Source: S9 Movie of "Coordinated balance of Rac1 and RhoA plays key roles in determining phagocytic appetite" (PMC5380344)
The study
The authors use L cells stably expressing stabilin-2, a receptor for phosphatidylserine (PS), as model phagocytes (L/Stab-2 cells). With FRET biosensors, mutants and a Rho kinase (ROCK) inhibitor, Y27632, they ask what Rac1 and RhoA do during uptake of dying or damaged cells.

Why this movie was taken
It is the vehicle control (DMSO, given 1 h before phagocytosis) for a companion movie of cells given Y27632. The targets are red blood cells (RBCs) aged in buffer for 4–5 days so that they expose PS. The movie is a single greyscale transmitted-light panel with no fluorescent marker; the methods describe phase contrast, the related figure legend says DIC. Elsewhere the paper scores ingestion in phase contrast as the target's change from light to dark. Frames were recorded every 1 min; the printed clock runs 00:00 to 03:00, read as h:min (3 h). No scale bar is visible in the frames shown.

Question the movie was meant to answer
Do control phagocytes take up PS-exposed RBCs, and if so how many, when, and how long after attachment?

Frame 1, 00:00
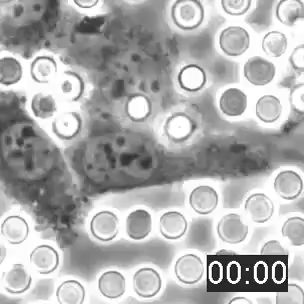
The L/Stab-2 fibroblasts are spread flat among PS-exposing red cells, and a few targets already sit over a cell body, apparently not yet ingested. At least two phagocytes can be made out by their large oval nuclei with dark nucleoli, with a thin bright boundary between them. The aged RBCs look round, without an obvious biconcave dimple, and most lie on the substrate beyond the cell margins.

From other work, stabilin-2 binds PS through its extracellular EGF-like repeats. Engulfment then needs Rac1-driven actin polymerization to push membrane around the target, while RhoA acting through ROCK promotes actomyosin contractility and often restrains uptake of dying cells. DMSO should leave ROCK active, so this movie sets the baseline number and timing of uptake.

Three RBCs near the central nucleus are strongly bright, as expected for targets still outside and resting on top of the phagocyte. One is surrounded by a pale, irregular collar that could be membrane beginning to ruffle, though optical halo could also contribute. Binding itself cannot be proved from one frame, and their attachment times are unknown. Some RBCs off the cells are already grey, so only a light-to-dark change in a tracked, cell-associated target will suggest ingestion.

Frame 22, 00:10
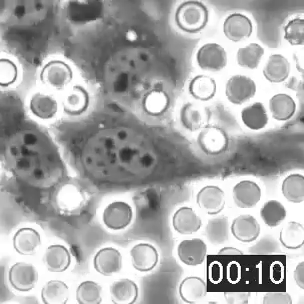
The phagocytes are capturing targets, but none of the RBCs I could follow has clearly been ingested. Where the left and central cells meet, an RBC reaches the margin by about 00:03 and stays grey for several minutes. Between 00:07 and 00:10 it shifts toward the left cell and becomes intensely bright with a ragged rim. Probably PS–stabilin-2 contacts are holding it while Rac1-driven ruffles lift or surround it; a change in its height alone could also brighten it.

The collared RBC slides along the central cell and keeps its pale skirt for all 10 min, which makes membrane ruffling more plausible but does not show closure. Another stays bright beside the nucleus of the upper cell, now clearly a separate phagocyte, so these targets are shared among cells.

Free RBCs jostle and rearrange, implying weak attachment. Some are dark while lying off the cells, so darkness alone cannot be scored as uptake.

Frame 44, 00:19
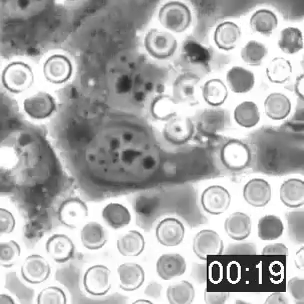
The phagocytes still hold targets without ingesting them, and their grip on some loosens. The RBC between the left and central cells loses its ragged collar between 00:14 and 00:19 as the left cell's body draws away from it, but it stays bright and against the margin. This weakens my earlier idea that membrane was enclosing it; the attempt has probably stalled while the tether holds.

Meanwhile the left cell carries another strongly bright RBC over its nucleus from 00:15. A pale, hazy RBC between the upper and central cells turns bright around 00:11–00:13 and settles beside the upper cell's bright target, consistent with firmer capture. That target now lies at the upper cell's margin, and the collared RBC sits in a gap along the central cell's process.

This margin retraction probably reflects actomyosin contractility, which DMSO should leave intact, though ordinary migration could do the same. No tracked target has gone dark inside a cell.

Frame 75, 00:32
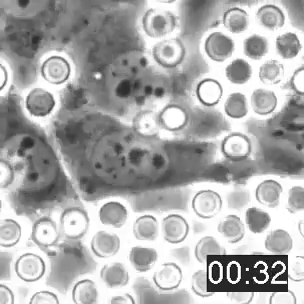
The upper cell catches a target and then loses it, so no RBC has yet been ingested. A pale, hazy RBC lies beside its nucleus at 00:19, is bright and collared at 00:21, then turns grey as it moves outward at 00:22 and rejoins the free RBCs by 00:23, nearly one cell diameter further out. Contact, brightening and collar can therefore all be reversed. Probably the PS–stabilin-2 bonds gave way before membrane closed around it, though jostling by free RBCs could also have pulled it off.

The left cell sends out a transient dark protrusion from its lower margin around 00:22–00:31, probably a ruffle. As it does so, a second RBC turns bright beside the one already held there, so protruding membrane may be what brings new targets into contact.

The pair between the upper and central cells persists, stacked closely from 00:21, with one member fading by 00:32 but not going dark. The collared RBC shifts across the central cell's process, still bright and outside.

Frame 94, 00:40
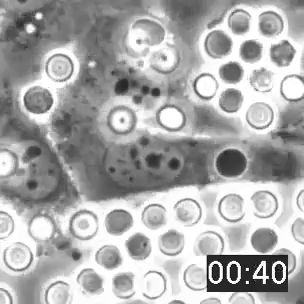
The central cell has now ingested a target, the first clear uptake. The collared RBC on its process is still bright at 00:33–00:34 as it moves inward from the margin, turns grey by 00:36 and uniformly dark by 00:37, then stays dark within the process through 00:40. It had been on this cell since the start, so it was held for about 35 min, yet the optical switch took only 2–3 min. Slow holding followed by fast completion suggests that starting or finishing a productive cup limits uptake; Rac1-driven actin probably extends the cup, but the movie cannot show that.

At the upper cell's far margin, a third RBC comes in beside the two already there, is grey by 00:38 and dark grey and distorted by 00:39. At 00:40 one of its bright neighbours begins to slide over it. This looks like uptake beginning within minutes of its arrival.

The fading member of the pair between the upper and central cells has brightened again with a wide collar, so its earlier fading was not ingestion. Its partner remains bright.

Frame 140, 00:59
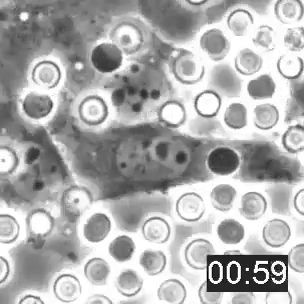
The upper cell has now ingested a target, the second clear uptake and in a different phagocyte. The RBC that had greyed at its far margin is covered by its bright neighbour at 00:41–00:43; as that neighbour slides off, a dark crescent appears at 00:44, and by 00:48 the whole RBC is dark, then stays so as it shifts inward. The RBC that arrived last was therefore most likely the one eaten, within about 10 min, while its bright neighbour stays outside. Holding time clearly does not decide the order of uptake, although the covering hides the exact moment of the switch.

The central cell's ingested RBC remains dark and intact about 20 min after its switch, so there is no visible breakdown yet.

Capture still often stalls. The upper cell's margin draws back by 00:59, leaving one bright member of the pair in the widening gap beside the central cell; its partner moves away from the central cell, still bright. Actomyosin contractility probably drives this retraction, though migration could too. An RBC below the left cell shifts up to its junction with the central cell, bright and uningested.

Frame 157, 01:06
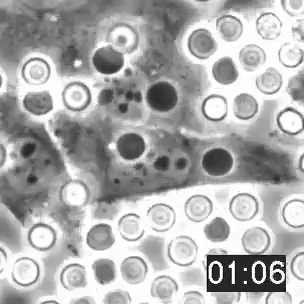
Two more targets are ingested almost together, one by the upper cell and one by the central cell, making four clear uptakes. At the upper cell's margin facing the free RBCs, a collared target greys at 01:00, is dark by 01:01, and by 01:03 has moved in beside the nucleus. Meanwhile the bright RBC left in the gap moves onto the central cell, looks oval with a greying centre at 01:01, and is dark over the nuclear edge by 01:03, becoming rounder by 01:06.

Both optical switches take about 2–3 min, like the first one, again fitting rapid cup closure, probably Rac1-driven. The inward shift may reflect actomyosin or microtubule transport. The gap target had been bright against the upper cell since 00:00, so it waited an hour and was then eaten by a different cell. Stalled capture can still succeed, a target can pass between phagocytes, and one meal does not prevent another.

The upper cell's margin spreads back toward the central cell, so its retraction was temporary. The RBC at the left–central junction stays bright and uningested, as does the gap target's former partner.

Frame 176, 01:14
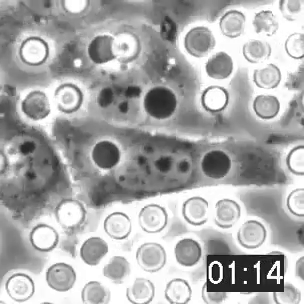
The two feeding phagocytes now mainly handle what they have eaten: no new RBC clearly goes dark, so the count stays at four. The central cell moves its newest meal off the nuclear edge toward the left cell, by about one RBC diameter. Most of this shift is done by 01:10, then it slows. Microtubule motors or actomyosin could drive it, though the nucleus may also be pushing the RBC aside. The first ingested RBC, in the same cell's process, stays dark and intact about 37 min after its switch, so breakdown is still not visible.

Capture continues without completion. In the upper cell, the bright RBC and its dark neighbour overlap more, which fits one lying above the other, but the bright one does not switch. At the left–central junction, the held RBC slips outward and loses much of its collar. A thin dark process, probably from the left cell, extends past it by 01:10–01:11 and largely withdraws by 01:13, so this protrusion leads to no uptake.

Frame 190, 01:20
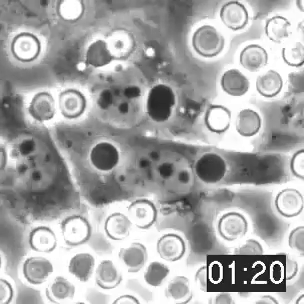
The upper cell is reshaping around its meals, and no new RBC clearly goes dark, so the count stays at four. The RBC beside its nucleus, round at 01:14, is stretched by 01:18 and oval with a notch in its outer side by 01:20, about 20 min after its switch. It stays equally dark and covers a similar area, so this looks more like squeezing than breakdown, although early phagosome remodelling is possible. The dark RBC at the far margin also becomes angular.

The likely cause is contraction, since the cell draws back its margin facing the free RBCs from about 01:17, opening a gap. A bright RBC comes close to the notched one around 01:16–01:17, then drifts outward, uningested, as a dark ruffle appears between them. Actomyosin tension, which DMSO should leave intact, is a plausible driver.

The central cell does the opposite: from 01:17 thin, ruffled membrane appears below its nucleus, probably an actin-driven lamella, reaching toward free RBCs. Its two meals remain round and dark.

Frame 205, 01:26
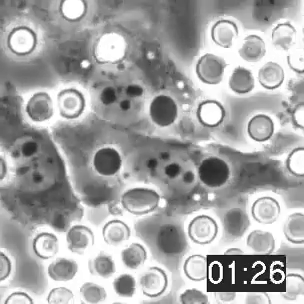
The central cell is starting to engulf another target, while its ruffling lower edge probably also gulps fluid. An RBC at that margin brightens by 01:21–01:23, becomes oval by 01:24, and by 01:26 is stretched along the edge with a greying centre, much as the gap target looked just before going dark. This fits a cup pulling it in, but it is not yet uniformly dark, so the count stays at four. Nearby, ruffles fold back around 01:22 and leave small, round bright bodies that persist, probably macropinosomes made by the same Rac1-driven actin machinery.

The upper cell's notched meal loses its notch by about 01:22–01:23 and is round again by 01:26, supporting reversible squeezing rather than breakdown. It is also paler, perhaps from flattening or early content loss. This cell spreads back into the gap as its meal rounds, consistent with relaxing tension. At its far margin, the bright RBC slides over the dark one and hides it, still uningested.

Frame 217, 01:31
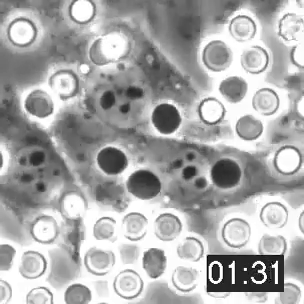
The central cell completes the uptake that was starting at 01:26, its third meal and the fifth clear ingestion overall. The stretched RBC darkens directionally: by 01:27 the half facing the cell interior is dark while the outer half is still pale, and by 01:28–01:29 nearly all of it is dark. It then moves inward and becomes rounder. This sweep suggests the phagocyte's membrane advances over the target from the cell side, probably by Rac1-driven actin, with release of cup tension letting it round up. Only about 6–8 min separate its brightening from uptake, against about 35 min for the first target, so the holding phase varies far more than the final switch.

The left cell captures another RBC, which is strongly bright at its lower margin by 01:30 beside a thin dark process, probably a ruffle or retraction fibre.

The upper cell's round meal is very dark again, arguing against the content loss I suggested; shape or focus better explains its paleness.

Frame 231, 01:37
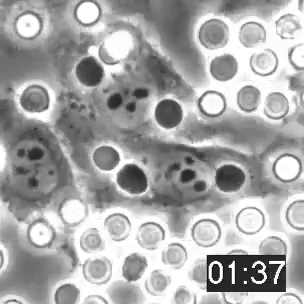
The upper cell ingests another RBC, its third clear uptake and the sixth overall, while one of the central cell's older meals may be starting to break down. The new target waits bright and collared at the upper cell's margin through 01:33, turns grey by 01:34 and dark by 01:35, shifting inward beside the bright–dark pair. It is the gap target's former partner, bright against these cells since about 00:11–00:13, so it waited more than 80 min for a switch of about 2 min. That contrast fits a long search for a productive cup followed by rapid closure, probably Rac1-driven.

The central cell's former gap target, inside for about 30 min, deforms slightly at 01:33, then pales and shrinks by 01:34 and stays that way through 01:37. Sudden haemoglobin loss through a damaged RBC membrane is plausible, perhaps as the phagosome matures. Paling reversed in an earlier meal, so flattening or focus is not excluded. Its neighbours stay dark, although they become more angular, probably from local squeezing.

The left cell still holds two bright targets at its lower margin, uningested.

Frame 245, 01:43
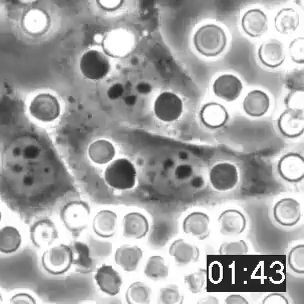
The phagocytes are mostly digesting or rearranging meals already inside them. No new target clearly goes dark, so the count stays at six. In the central cell, the shrunken, pale meal stays pale for all six minutes, about 9 min since it changed. The earlier meal's paling reversed, so this persistence favours real haemoglobin loss, though flattening remains possible. The first meal, in the process, rounds up and becomes moderately greyer by 01:40–01:43, more than an hour after its switch; relaxed squeezing or early content loss could explain that. The third meal stays very dark, so these changes are not synchronous.

The upper cell's newest meal remains dark, supporting its ingestion. The bright RBC above the older meal again covers it, uningested. A dark ruffle flares at this cell's far margin around 01:39–01:42, then flattens, probably a brief actin-driven protrusion.

At the left cell's lower margin, the two held targets diverge. The one nearer the junction stays as bright as before, while the other dims slightly from about 01:41. A small dark ruffle rises beside them around 01:40–01:43, so this margin is still active, but neither RBC is taken in.

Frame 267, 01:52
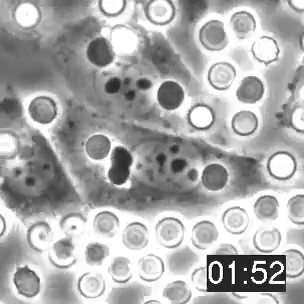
The central cell is now sharply deforming its third meal, about 23 min after ingestion. This RBC is almost round at 01:43, notched by 01:45, and steadily pinched at the waist until it is two-lobed by 01:52. It stays very dark throughout, so it probably keeps its haemoglobin. Contractile actomyosin around the phagosome could be pinching it, perhaps toward fission, as reported for phagosomes in other phagocytes. The lobes remain joined, though, and crowding by the nucleus or the RBC's own collapse could also explain the shape.

The shrunken neighbour remains pale about 18 min after its change, further favouring real content loss. The first meal is palest around 01:47 and darker again by 01:52, so my suggestion of early loss there weakens.

No target newly goes dark, so the count stays at six. The left cell gains a strongly bright RBC near its nucleus by 01:49–01:50, and the upper cell holds a bright one at its margin, both uningested. Dark, ruffle-like processes appear around another phagocyte at the field's edge from 01:49.

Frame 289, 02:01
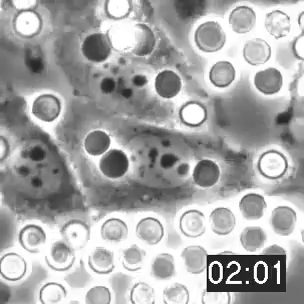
The central cell's pinched third meal recovers instead of dividing. Its two lobes broaden and merge by 01:53, and it is round by 01:55 and stays dark through 02:01, arguing against the phagosome fission I suggested. The slow pinch and fast rebound fit reversible squeezing, perhaps by actomyosin, of an RBC that is still deformable, although swelling cannot be excluded. Its formerly pale neighbour becomes darker by 02:01, so the case for haemoglobin loss also weakens: flattening or focus could explain that paling.

The upper cell is probably ingesting another target at its far margin. An RBC arriving from outside is ringed and pale at 01:55, grey at 01:56 and distorted at 01:57, then is partly covered by the bright target from 01:58. The side left uncovered darkens by 02:00–02:01. The switch again appears to take minutes, but because the overlap hides most of the RBC I leave it out of the clear count, which stays at six.

The left cell's bright RBC shifts off its nuclear region toward the field's edge, uningested. Dark, ruffle-like processes enlarge on the phagocyte at the opposite edge.

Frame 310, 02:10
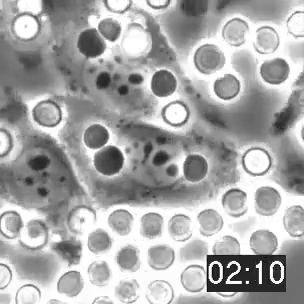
The left cell is extending new membrane among the targets below it, but no held RBC clearly goes dark there. A small dark patch appears beyond its lower margin at 02:03–02:04 and enlarges into a ruffled wedge by 02:07–02:08. By 02:10 grey cytoplasm reaches toward it between two RBCs, which suggests a lamella with a folded tip, probably driven by Rac1-dependent actin. As it grows, the half-dark RBC beside it brightens, possibly lifted by the membrane. Both neighbouring targets remain outside, so protrusion and contact are not yet uptake.

At the upper cell's far margin, its first meal emerges from one side of the bright RBC at 02:04 while the dark crescent of the new RBC still shows on the other. For that moment the cell has four dark bodies against three scored uptakes, which supports a seventh ingestion, although the bright RBC then slides over the new one. The first meal is smaller and more mottled than its neighbours about 80 min after uptake, possibly through shrinkage.

The upper cell's other bright target slides inward along the border with the central cell, uningested. The central cell's three meals stay dark and nearly round, further weakening the case for breakdown.

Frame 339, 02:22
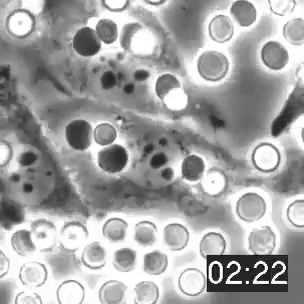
The central cell ingests its fourth meal, the seventh clear uptake apart from the upper cell's largely hidden one. The RBC in the cleft at its border with the left cell is still grey and ringed at 02:16, dark and oval by 02:18, and beside the older meals by 02:22. It had lain in that cleft, touched by three cells, since the movie began, so more than two hours of closeness ended in a switch of about 2 min. That again suggests rapid cup closure, probably Rac1-driven, followed by inward transport. Because it was never strongly bright there, it may have been wedged between cells rather than held on one.

Next to it, a smaller, older meal pales by about 02:14 and stays pale and slightly shrunken through 02:22. Haemoglobin loss is possible again, but earlier paling reversed, so flattening or focus remains likely too. The central cell also draws a bright RBC in from its lower margin, near a ruffle, by 02:16; it remains uningested.

At the upper cell's far margin, a grey body emerges beside the bright RBC from about 02:15, on its inner side, fitting the RBC covered there since about 02:05. Its border target moves over an older meal, still bright. The left cell's wedge disappears by 02:14 without uptake.

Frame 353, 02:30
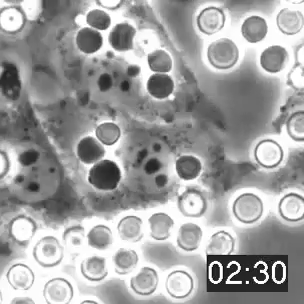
The upper cell ingests its border target, the eighth clear uptake. This RBC rides over an older meal, still bright at 02:25, and by 02:26 two separate dark bodies lie there, the lower one where the bright target had been. It had been bright at this cell's margin for at least 50 min, and probably much longer, yet switched within 1–2 min, fitting rapid cup closure, probably Rac1-driven.

At the far margin, the grey body that emerged from about 02:15 is a separate RBC, fully dark and clear of its bright neighbour by 02:30. The upper cell now shows five dark meals against four scored switches, so at least nine RBCs appear ingested overall. The extra one fits the RBC that greyed and was covered from 01:56. The clock jumps from 02:27 to 02:30, so the moment it comes clear is not recorded.

The central cell's bright target slips outward from over its meal to the cell's margin by 02:30, still bright and ringed, so its grip has loosened without release. That cell's pale meal stays pale without further shrinking, so breakdown remains unproven. The left cell still holds a bright RBC at its lower margin, uningested.

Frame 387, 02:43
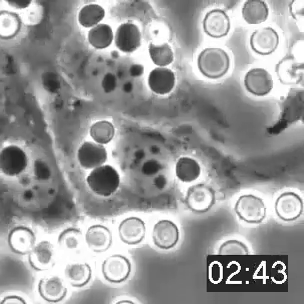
The left cell completes its first clear ingestion, the ninth scored switch, so at least ten RBCs now appear to have been taken up. A target at its outer side, partly beyond the field's edge, is strongly bright at 02:38, dimmer and ringed by 02:40, and uniformly dark beside the nucleus by 02:42. If this is the RBC seen near that nucleus from about 01:48, it was held for more than 50 min, again far longer than the switch; its time at the edge makes identity uncertain. Rac1-driven cup closure remains the likely final step.

Dark ruffles flare along the left cell's border with the upper cell until about 02:37, then flatten without an obvious meal. At the opposite edge, another phagocyte's dark process thickens and touches an RBC at 02:37; the RBC jumps toward that cell and turns intensely bright at 02:38, then is ringed and further off by 02:39. The process probably picked it up, but any hold is brief within the field.

The central cell's marginal target stays attached and bright through 02:42, then dims by 02:43, still uningested. Its pale meal barely changes.

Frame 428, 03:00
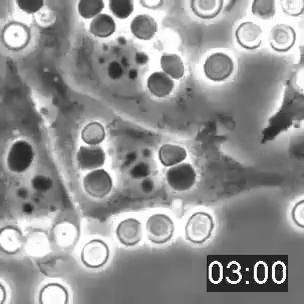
The central cell completes its fifth uptake, the tenth scored switch, so at least eleven RBCs appear ingested in 3 h. Its marginal target, ringed and pale at 02:43, is half dark at 02:44 and uniformly dark beside an older meal by 02:45. It was held for about 30 min, so its dimming at 02:43 was the start of uptake. Small bright bodies beside it fade by about 02:54 and may be macropinosomes formed during cup closure.

Two older meals in this cell pale. The first meal becomes angular from 02:45, and the third, very dark until then, greys steadily from about 02:48 and has lost much of its darkness by 03:00, while the newest stays dark. This mismatch argues against a general focus change and revives early haemoglobin loss, about 80 min after that RBC was eaten, though flattening remains possible.

A sixth dark RBC appears in the upper cell's cluster at the field's edge from about 02:45, where a bright held target had drifted out of view around 02:36. It is probably that target, eaten out of sight, so its uptake cannot be scored. By 03:00 the left cell extends folded membrane among three bright targets, still uningested. Control phagocytes thus remain active, with variable holding and rapid final switches.

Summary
The L/Stab-2 phagocytes capture PS-exposed RBCs at their margins or on top of their bodies, hold them for minutes to more than an hour, then ingest them in a fast final step. In other work, stabilin-2 binds PS through EGF-like repeats and signals toward Rac1 [PMC6723754], while RhoA–ROCK activity can restrain uptake [PMC8394172]; none of these molecules is visible here. Bright, collared targets sat on the cells from 00:00. An early capture by the upper cell failed at 00:21–00:23. The central cell made the first clear ingestion at 00:34–00:37, and the upper cell followed by 00:44–00:48. The central cell reached five meals (also about 01:03, 01:29, 02:18 and 02:45), and the upper cell four scored meals (also 01:01, 01:35 and 02:26) plus one whose switch, at about 01:56–02:04, was largely covered. The left cell ate one by 02:42, though it held several others for long periods. Meals gathered beside nuclei and were squeezed, some reversibly, as margins retracted and respread. Some meals paled, but none visibly broke up. By 03:00 far fewer free RBCs remained nearby, through uptake, drift or both.

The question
Control phagocytes do take up PS-exposed RBCs: ten scored light-to-dark switches, and at least eleven ingested targets, across three cells in 3 h. The first clear one came at about 00:37, two by 00:59, six by 01:35 and ten by 02:45. Holding before ingestion varied enormously: under 10 min for two targets, about 30–35 min for two, an hour for one that was held by the upper cell but eaten by the central cell, and more than 80 min for another. One RBC lay in a cleft between cells for over 2 h before it was eaten. The final switch usually took 2–3 min. The movie answers yes clearly (compare 00:00, 00:59, 01:31 and 03:00), but number and timing only partly. Some targets were already attached at the start, overlap hides some switches, and darkening without a membrane marker does not prove closure. In the Y27632 companion movie, one cell alone holds about a dozen dark RBCs by 02:26, against five or six at most per cell here. This fits ROCK restraining uptake, but it is one field each with different target density.

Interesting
1. Ingested RBCs change shape reversibly: the central cell's third meal was pinched from 01:45 to 01:52 and round by 01:55. Cell tension probably squeezes phagosomes whose contents remain deformable. The shape change is clear, its cause uncertain. Test with myosin II and phagosome-membrane reporters, with and without Y27632.

2. Meals in one cell pale at different times (01:34, 02:14, from about 02:48) while newly eaten ones stay dark, and some recover. This could be early haemoglobin loss or flattening. Confidence is low, especially for loss. Test with absorbance imaging at the haemoglobin Soret band, a lysosome marker and z-stacks.

3. Waiting time does not predict uptake: a late arrival at the upper cell was eaten within about 10 min while neighbours waited more than an hour, and the left cell held targets but ate only one, late. Local Rac1/RhoA balance, stabilin-2 level or target PS could differ. The difference is visible, but three cells are few and the left cell is cut by the field's edge. Test by measuring surface stabilin-2, FRET activity and annexin V on targets alongside single-target histories.

